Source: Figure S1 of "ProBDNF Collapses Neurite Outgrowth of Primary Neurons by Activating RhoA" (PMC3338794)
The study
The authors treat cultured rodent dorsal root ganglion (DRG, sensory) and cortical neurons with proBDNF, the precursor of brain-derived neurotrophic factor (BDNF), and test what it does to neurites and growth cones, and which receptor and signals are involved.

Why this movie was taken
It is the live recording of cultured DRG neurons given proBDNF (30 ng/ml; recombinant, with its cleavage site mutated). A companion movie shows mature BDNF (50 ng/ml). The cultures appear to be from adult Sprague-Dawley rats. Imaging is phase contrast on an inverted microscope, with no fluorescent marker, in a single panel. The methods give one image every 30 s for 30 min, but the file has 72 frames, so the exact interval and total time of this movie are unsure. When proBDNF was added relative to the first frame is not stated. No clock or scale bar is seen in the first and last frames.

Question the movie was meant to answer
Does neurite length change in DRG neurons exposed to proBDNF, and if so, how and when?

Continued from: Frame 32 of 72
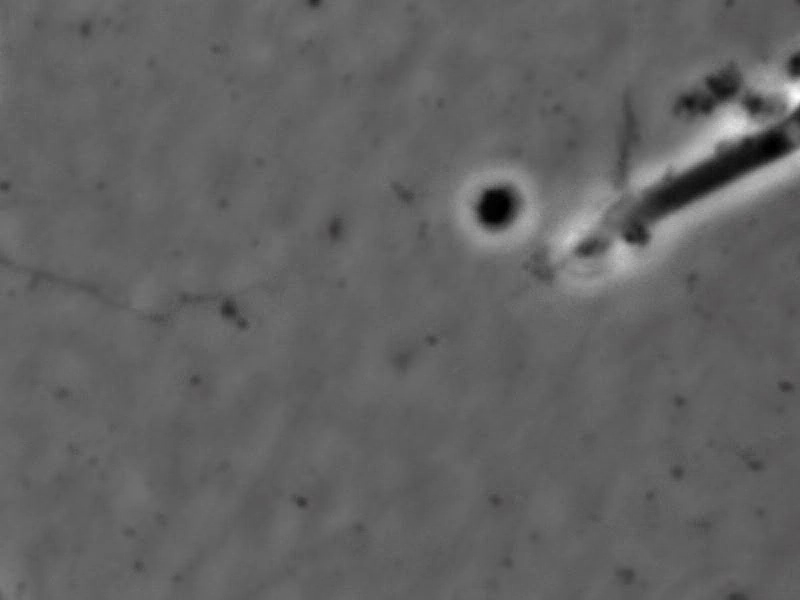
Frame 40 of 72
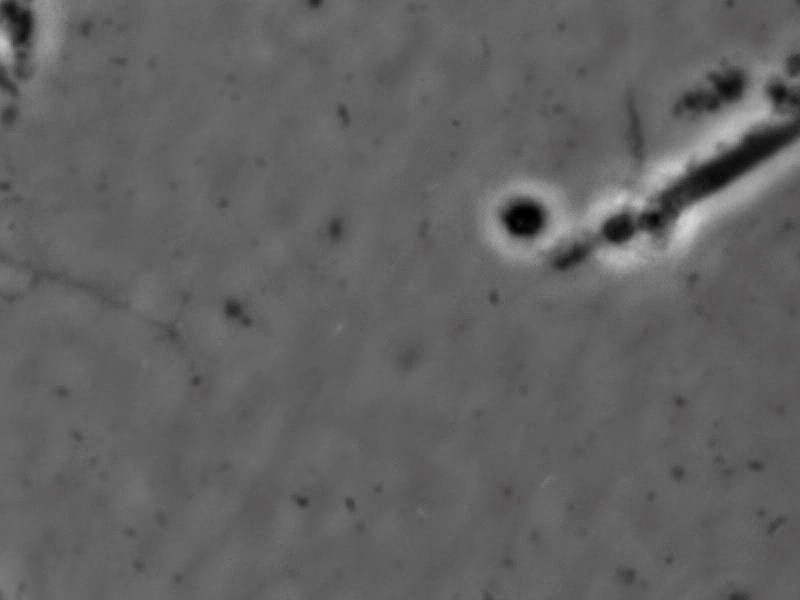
The process has resumed slow shortening, and its terminal remnant is now coming in too. The shaft end creeps toward the cell body. The outer hooked material stays put at first and condenses into a dark pointed strand, then is drawn inward, mostly after frame 38, so its anchorage has probably weakened. The lateral strand's outer end stays fixed while its base follows the tip, consistent with a tether under tension.

Between them, a globule swells with a bright rim by frame 34, shrinks by 36, partly regrows at 37, and ends as beads in line with the shaft. Repeated blebbing under cortical contraction fits, with focus contributing. The dark round body beside the tip jitters to and fro without following it, as a loosely held particle would.

The original fibre's near end swings away from its lump, which stays behind; this corrects my idea that the lump slides along it. On the upper flank, the granular clump stays exactly in place while the shaft moves past it, so it is probably stuck to the substrate rather than being a ruffle of this cell.

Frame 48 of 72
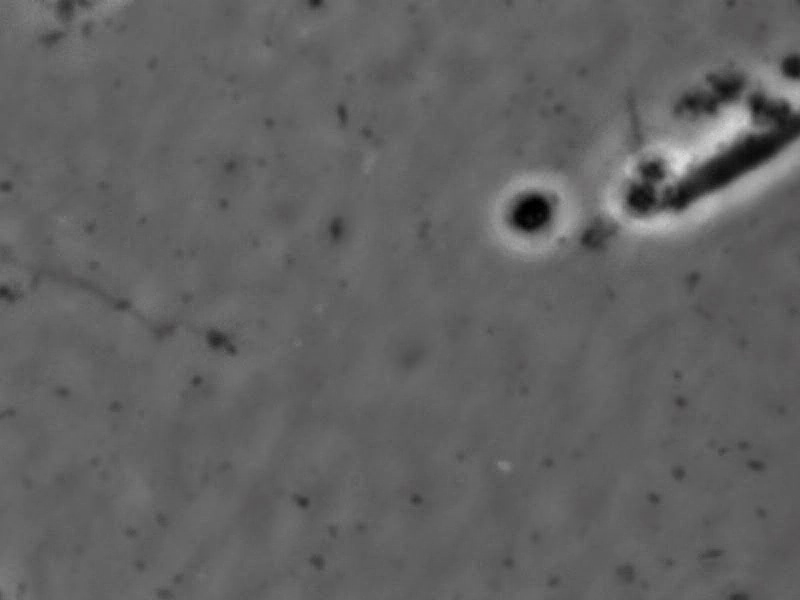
The process shortens only a little here, while its terminal remnant goes through another, larger change of shape. A second globule bulges beside the first by frame 41 and both persist to 44. At 45 they flatten into a pale, granular sleeve in line with the shaft, and by 46 two dark globules stand on the opposite flank, the outer one shrinking at 48. Pressure from a contracting cortex could escape wherever the membrane-cortex link is weakest, but a similar pair re-forming within two frames could equally be the remnant rolling over its neck.

The outer pointed strand draws inward until about frame 46 and then holds, so its adhesion slipped and seems to have caught again. The lateral strand thins but keeps its outer end fixed. The shaft stays dark and intact, which argues against general fragmentation.

The lump I said stayed behind moves into line with the original fibre's near end, with a faint trace between them, so they are probably connected again.

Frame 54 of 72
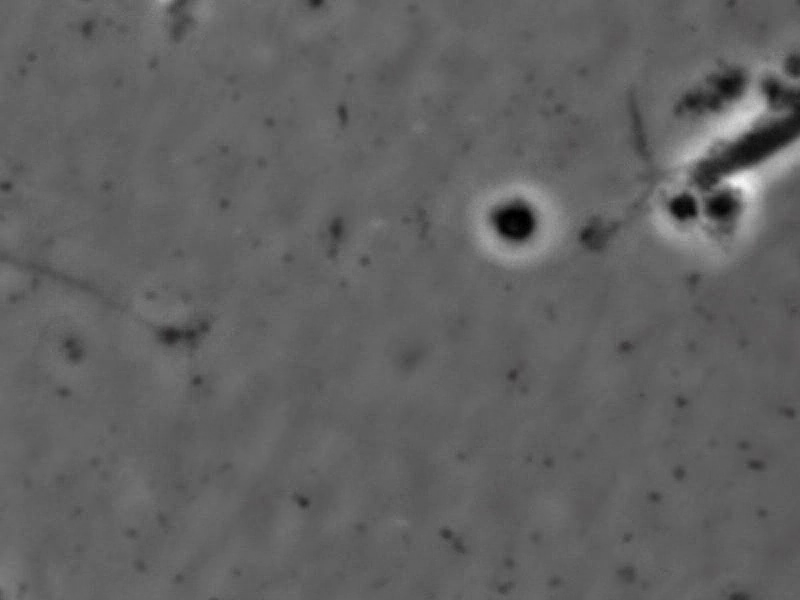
The process stays nearly stalled through frame 52, then withdraws in short steps as its terminal remnant flips across the tip. Until then two globules persist on one flank, the outer one shrinking and swelling repeatedly, as expected if contractile pressure inflates blebs and rebuilt cortex pulls them back. At frame 53 they crumple into a granular mass in line with the shaft, and by 54 a similar pair stands on the opposite flank. This second quick flip of a matching pair favours the remnant rolling over its neck more than fresh blebs on each side, though collapse and regrowth remain possible.

The withdrawal exposes the lateral strand and a second strand, from the stationary outer material, converging near the tip. That anchor is still holding. Probably two remaining adhesions still resist actomyosin tension.

The detached fibre's lump draws outward with its near end, supporting their connection.

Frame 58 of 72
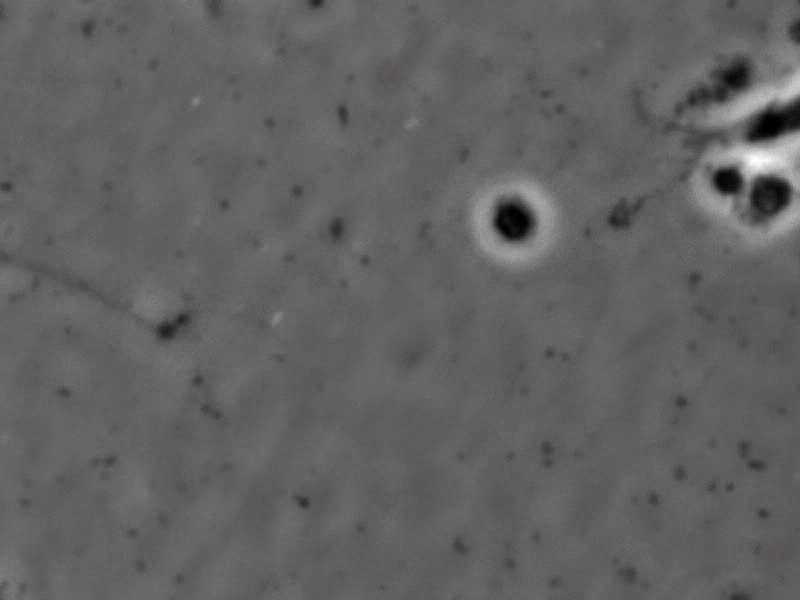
The process is retracting steadily again: its shaft end moves toward the cell body in every frame, ending its near-stall, while nearby substrate marks stay put. The end also condenses into a dark knob, as expected if contraction packs contents into it, and the two globules follow, the inner one swelling early and persisting. A swollen remnant dragged inward by actomyosin tension fits this.

The outer material begins to creep inward from about frame 55, then jumps toward the cell body between frames 57 and 58 along with the globules. One of the two adhesions I described as resisting has therefore probably yielded gradually and then slipped, and its load passed inward. The lateral strand keeps its outer end fixed while its base is dragged along, bending it into an elbow, so it probably also sticks along its length. Several fine strands now span the vacated gap.

The granular clump on the upper flank shifts only a little as the shaft slides past, so it is not rigidly attached to it.

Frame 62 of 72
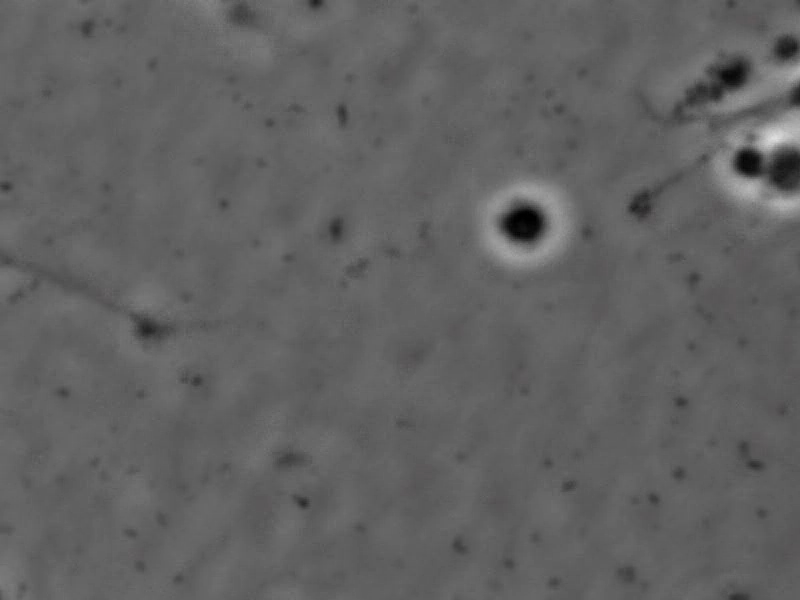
The process keeps retracting until its dense end has nearly left the field. The first step is the largest and smaller ones follow, while nearby substrate marks hold. Behind it, the vacated path is bridged by a lengthening bundle of fine strands that leads back to the elbow of the lateral strand, whose hooked outer end stays fixed. Cytoplasm is still being drawn inward, probably by actomyosin, while narrow membrane tethers stay stuck outside.

The outer material slides toward the cell body through frame 60, then about half as fast, and its strand becomes straighter and clearer. This fits a weakened adhesion slipping under load and perhaps partly re-gripping. The two globules persist as they are dragged in, so the remnant is neither shed nor reabsorbed.

The granular clump on the upper flank stays put as the end withdraws past it, so it is probably attached to the substrate, as left-behind membrane, debris or another cell.

The detached original fibre's near end recoils slightly outward, and a faint thread now trails from it, suggesting a thin residual connection.

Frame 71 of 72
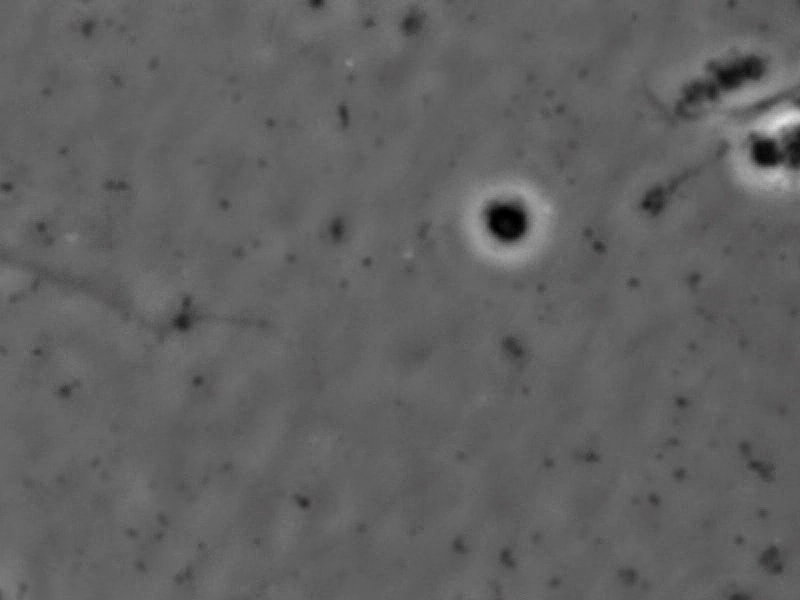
The process's dense end has now left the field, so its further shortening can no longer be measured directly. The remnant still in view is coming in more slowly: the two globules move toward the cell body a little faster up to frame 65, then only creep, while substrate marks hold. Contraction may be easing, or the remaining contacts may be carrying more of the load.

The outer material creeps inward by about the same distance as the globules, so their connecting strand barely changes length. Its adhesion is probably slipping rather than gripping, which weakens my re-gripping idea. The lateral strand's outer end stays nearly fixed, and neither strand has been reabsorbed.

On the upper flank, a separate dark body near the granular mass disappears by frame 63 as the mass lengthens, so it may have joined it.

The original fibre's lump swings inward after frame 67 and its trailing thread becomes clearer, so its earlier outward recoil was not lasting; fluid movement or residual tension could explain this. A causal role for proBDNF remains untested here.

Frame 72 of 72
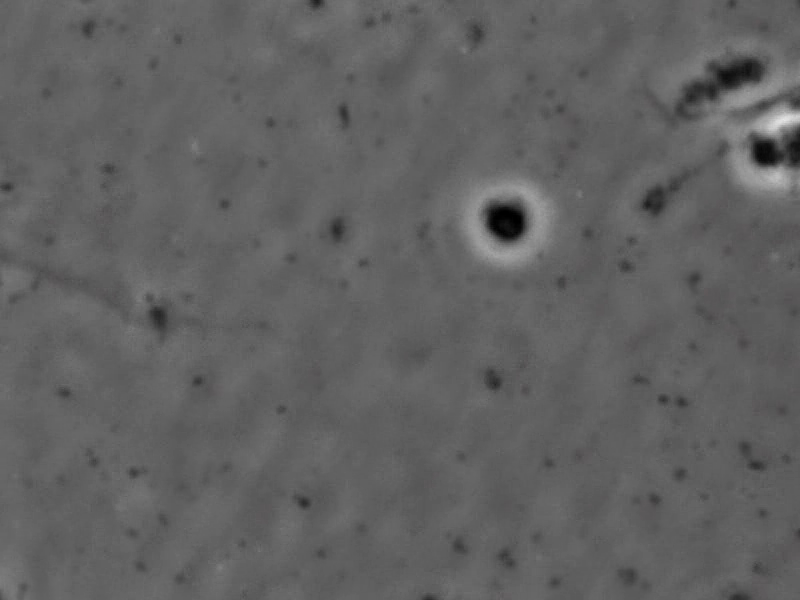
The process's terminal remnant has almost stopped: the globules, outer material and granular mass hold position in this last step, so tension and remaining adhesions are probably close to balance there, although the dense shaft end is out of sight.

The detached original fibre is still relaxing. Its lump shifts outward and turns, drawing away from the vacated path, while the far end of its trailing thread stays put. The thread therefore spans a longer gap and becomes fainter, as a membrane strand stretched from a substrate contact would, though focus may add to the fading. This reverses the inward swing I reported at frame 71, so the lump probably moves to and fro under fluid motion and residual elasticity rather than steady pull.

Overall, this cell shortened strongly from about frame 6, then crept through a long near-stall and retracted again, leaving tethers behind. Actomyosin contraction fits that pattern, and p75NTR–RhoA signalling could drive it, but this movie alone cannot separate proBDNF from spontaneous retraction.

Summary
The process of this presumed DRG neuron keeps its length through a balance between substrate adhesion and internal support on one side and contractile tension on the other. Through about frame 5 it held its length while outlines along its flanks changed. From frame 6 to 16 it shortened fast, with its largest single step between frames 7 and 8: the tip withdrew, the distal segment compressed, the shaft's contents slid inward and thin strands spanned the vacated path. By frame 20 its dense end had covered up to about two thirds of the shortening that can be seen. From then to about frame 52 it only crept, at roughly a tenth of the early rate, while its terminal remnant bulged, collapsed and flipped. It then retracted steadily, at a bit under half the early rate, until its dense end left the field soon after frame 62. The remnant had almost stopped at frame 72. Actomyosin tension pulling against adhesions that slip one by one probably explains this. At the stated 30 s interval, retraction would start about 2.5 min into the recording, but the interval is uncertain.

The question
The movie answers this partly. The process clearly shortened: its end drew back past fixed substrate marks between frames 1, 9, 20 and 48, and had left the field by frame 72. Shortening began at about frame 6, was fastest to frame 16, and resumed strongly at frames 54–62. It occurred by withdrawal of an intact shaft that left tethers behind, not by fragmentation. Total loss is unknown because the end left view and the fibre's far end was never seen. In the companion recording with mature BDNF, a process of similar build keeps its tip in place for about 60 frames and then extends out of the field, the opposite outcome. That is one cell under another treatment, not an untreated control. The movie therefore cannot show that proBDNF caused the shortening: the addition time is unstated, there is one cell, and no receptor or RhoA signal is reported.

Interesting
The retraction alternates fast phases with slow creep. Adhesions may fail in sequence under sustained tension, or contractility may pulse. Other cues give similar pictures: in neuronal cells, a cannabinoid agonist causes neurites to retract and leave retraction-fibre-like remnants, alongside cell rounding that depends on myosin II (PMC4179426), and S1P retracts adult sensory neurites in association with RhoA/ROCK activation (PMC5641356). I am confident of the pattern, not the cause. Imaging paxillin with traction force, with and without ROCK or myosin II inhibition, would separate the two.

The terminal remnant repeatedly shows paired globules that collapse and reappear, twice flipping to the opposite flank within two frames (44–46 and 52–54). This could be bleb cycling in a retraction bulb, but the matching pairs fit a remnant rolling over its neck better. Confidence is moderate, since focus and particles interfere. Membrane and F-actin reporters with z-stacks would test it.

The original fibre appears to detach from the tip by about frame 15, yet persists to frame 72, bending and carrying a lump that probably arrived as a drifting particle. It could be a retraction fibre or a severed distal neurite; the parent could even be a Schwann cell. Confidence in persistence is high, in identity low. Staining the same field for βIII-tubulin, S100 and p75NTR afterwards would help, though p75NTR alone would not distinguish the cell types.

